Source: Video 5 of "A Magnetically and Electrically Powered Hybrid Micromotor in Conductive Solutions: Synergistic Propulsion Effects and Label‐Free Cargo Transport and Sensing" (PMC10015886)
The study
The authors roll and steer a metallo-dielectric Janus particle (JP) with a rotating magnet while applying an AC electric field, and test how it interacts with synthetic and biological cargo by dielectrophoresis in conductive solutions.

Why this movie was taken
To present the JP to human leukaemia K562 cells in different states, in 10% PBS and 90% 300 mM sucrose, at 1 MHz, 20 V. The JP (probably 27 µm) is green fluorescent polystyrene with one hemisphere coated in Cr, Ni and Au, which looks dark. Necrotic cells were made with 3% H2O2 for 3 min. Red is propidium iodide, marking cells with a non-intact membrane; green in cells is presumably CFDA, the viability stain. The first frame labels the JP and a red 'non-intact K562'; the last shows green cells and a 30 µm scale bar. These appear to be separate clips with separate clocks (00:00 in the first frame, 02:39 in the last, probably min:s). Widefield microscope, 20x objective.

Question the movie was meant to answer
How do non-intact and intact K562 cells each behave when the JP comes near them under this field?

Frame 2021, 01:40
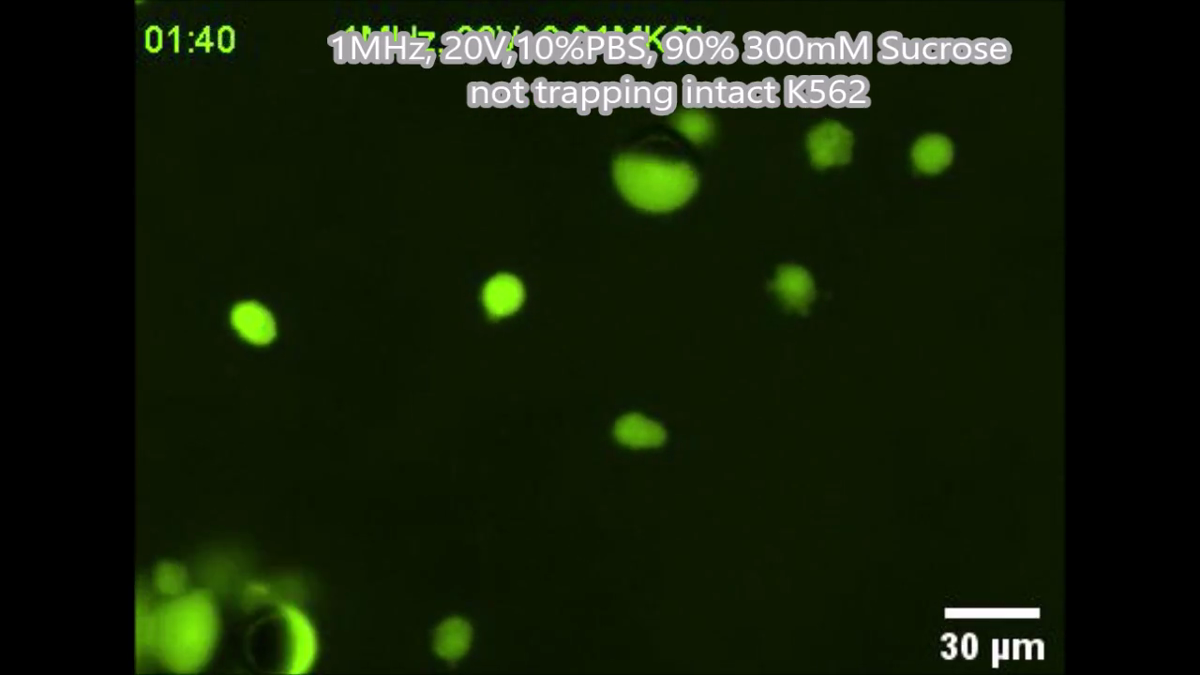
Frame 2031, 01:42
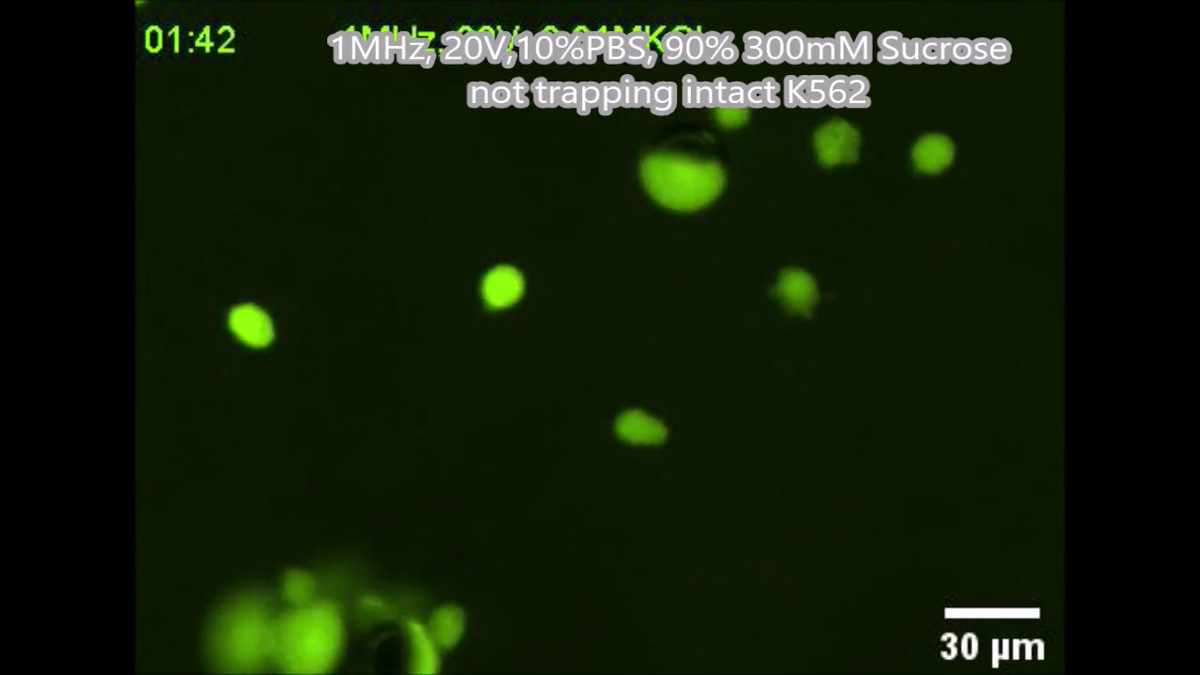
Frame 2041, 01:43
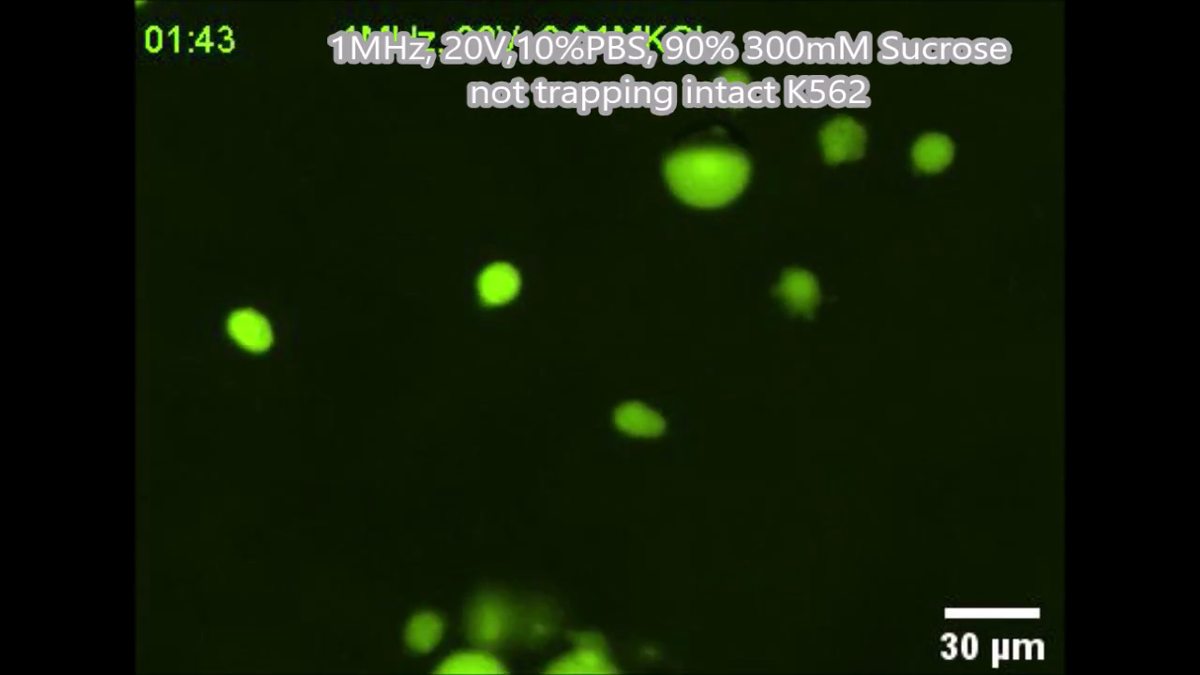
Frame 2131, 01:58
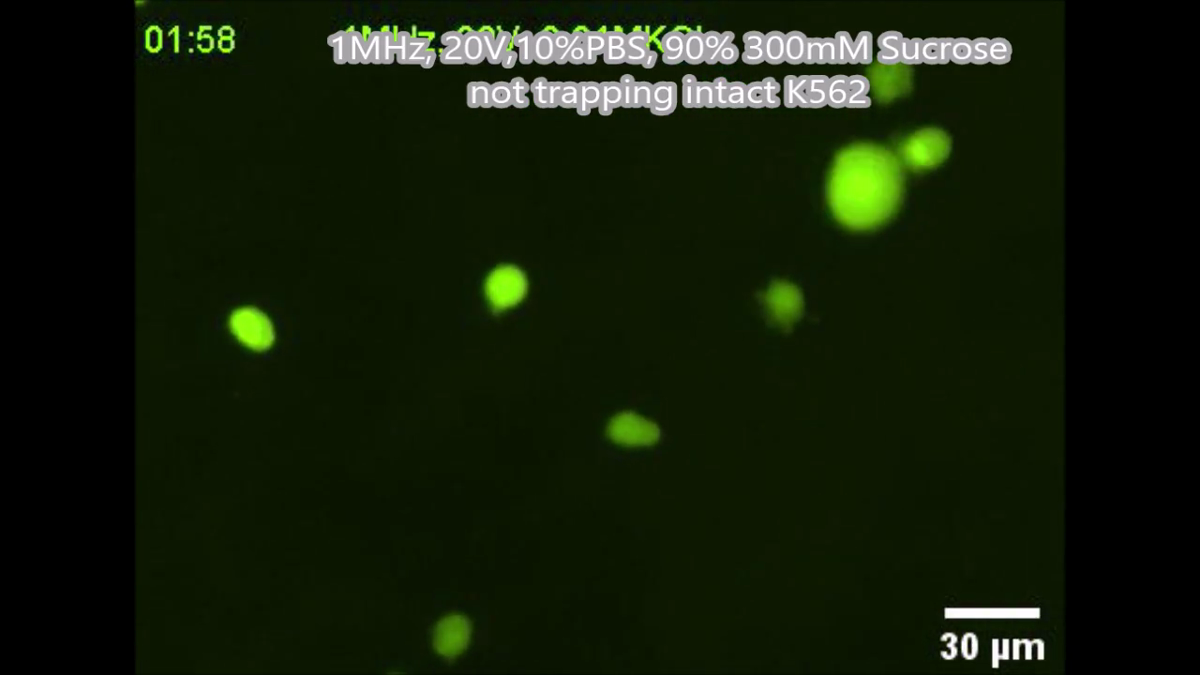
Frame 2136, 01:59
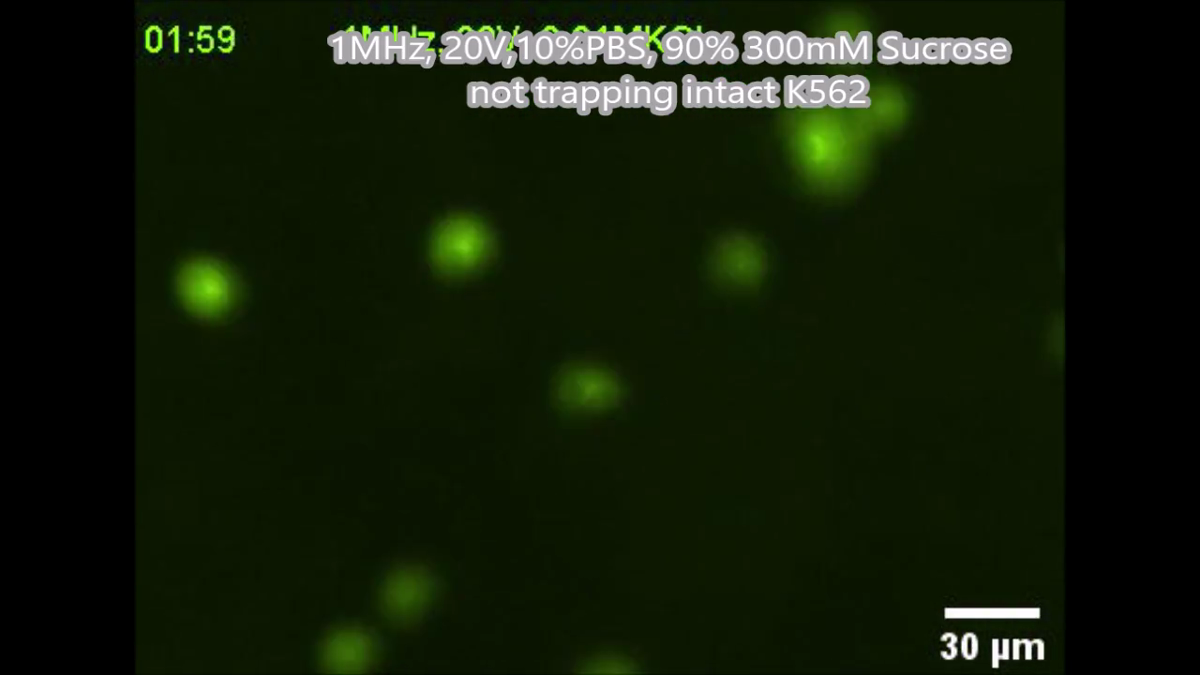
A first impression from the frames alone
CFDA-bright bodies travel with a neighbouring JP cluster in the same clip labelled 'not trapping intact K562'. Seen: several smaller, blurred, CFDA-bright bodies move with two or more JP-sized spheres through 01:40-01:43, while the followed JP keeps no cell. If they are intact cells, this is a counterexample inside the same chamber, under the same magnet and apparently the same field. Inference: the gap between touching JPs could form a strong-field site that holds ion-rich cells by positive DEP. Closed rolling flow between two spheres or adhesion could do the same. This would make trapping depend on JP number, not only on membrane state.

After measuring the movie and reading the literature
A rolling bead clump carries cell-sized bodies
In one clip labelled as not trapping live cells, one clump of about three magnetic beads rolls past already carrying cell-sized bodies that turn over with it, and leaves behind the one free cell that it bumps; why the bodies stay on, and whether they are live cells, was not tested.

What cannot be settled comes first. The cluster is never shown with the field off, membrane state is not imaged in this clip, and single and paired JPs are not compared at matched speed. The cause of the carriage is therefore untested.

What is seen is one cluster in one passage. Two, probably three, Janus particles (JPs) roll through the lower edge of the live-cell clip between frames 2009 and 2073 at about 24-37 µm/s, with at least two cell-sized bodies aboard. Nearby resting cells do not share the motion.

The first reader proposed that touching JPs form a field trap. Three observations lean the other way. The load arrives already attached. The arrangement recurs every 2.0 s, as a body turning with a 30 rpm magnet would: bodies-only correlation averages 0.89 and 0.87 after one and two turns against 0.74-0.79 at other lags. And the only free cell touched, 1 of 1, is shoved about 10 µm and left. Each is limited. Only one of three bodies-only templates separates cleanly, and one whole-cluster template is contrary. A trap fixed to the turning JPs would be periodic too. One contact is one contact. I favour a sticky, pre-formed aggregate at about 60%, with adhesion inferred.

The contrast drawn with the single JP is wrong as stated. Over frames 1981-2109 one green cell loops along with the followed JP for about 125 µm, and a second is wrapped round it later and left. Neither is held at a fixed pole, so the authors' 'not trapping' can stand in that sense.

Nor does travel need the field in every case. In the captioned no-field clip, one propidium iodide-positive cell goes left with the rolling JP and comes back with it over frames 1197-1365; its identity across one detection gap is inferred. In the other no-field clip, from s001 in 1x PBS, the cell is touched and not carried: 1 of 2.

Figures 5 and 6 and supplement page 5 were opened, and none shows the cluster; Figures 1-4 and the S4 panels were not opened. The paper already describes spiral paths of weakly held live cells at 100 kHz. The nearest paper opened, PMC5709445, has DEP-loaded clusters rolling under a magnet; cycloid hydrodynamic carriage is in PMC13430672. What is left is one uncommented instance, with no new mechanism shown. The practical caution is that co-travel is not by itself evidence of trapping.

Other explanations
(1) DEP trap in the JP-JP gaps or fixed to the tumbling JPs (first reader): about 15%. For: Figure 6 gives viable K562 a positive velocity of about +15 µm/s at 1 MHz in 10% PBS; turning with the JPs does not exclude it. Against: clear bodies sit on the outer side of the spheres, not evidently in gaps; 1 of 1 free cell touched was not taken. (2) Closed rolling flow: about 15%. For: 2 cells loop with one JP with the field on, 1 with it off. Against: the one loop seen lasts of order 15 s, not 2 s; in s001 the cell is not carried. (3) Other mixtures, including flow plus brief sticking: about 8%. (4) Splice, drift or compression artefact: about 2%; nearby cells stay put. Bodies being debris or dead cells is not excluded and fits any of these.

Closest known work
Nearest: PMC5709445 (opened): shuttle-cargo clusters, loaded by DEP, roll under a rotating magnet. Same: a rolling loaded cluster. Differs: held by DEP and released on field-off; single shuttle; silica and E. coli. Source PMC10015886 (opened): same JP and cells; DEP signs, trapping rates and spiral paths; no JP cluster found. PMC13430672 (opened): magnetic platelets carry beads hydrodynamically on cycloid paths; same kind as the looping single-JP travel; it cites Chamolly et al. 2020 on trapping by surface rollers, not opened. PMC5823901 (opened): DEP loading on one Janus sphere; no JP-JP gap trap in the passages read. Abstracts only: PMC4725760, PMC8948265. Left as new: only this one instance of a multi-JP aggregate bearing cell-sized bodies inside a clip captioned as not trapping, with no new mechanism shown.

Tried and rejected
Propidium iodide test from the red channel: not possible, R/G is constant. Periodicity: whole-cluster templates from 2021 (contrary) and 2033 (weak), and bodies-only templates from 2025 and 2029 (not separated from some other lags) do not support it on their own. Automatic tracking of the carried cell: partly lost under the caption, positions completed from images. Frames after 2121 not used for drift (stage and focus move). Field-off frames from 1381 on set aside, no caption. An older caption lies under the overlay and may read 0.01 M KCl; the overlay was taken at its word. Trapping rates not re-measured. Not runnable: field-off view of the cluster, propidium iodide alongside, single against paired JPs at matched speed.

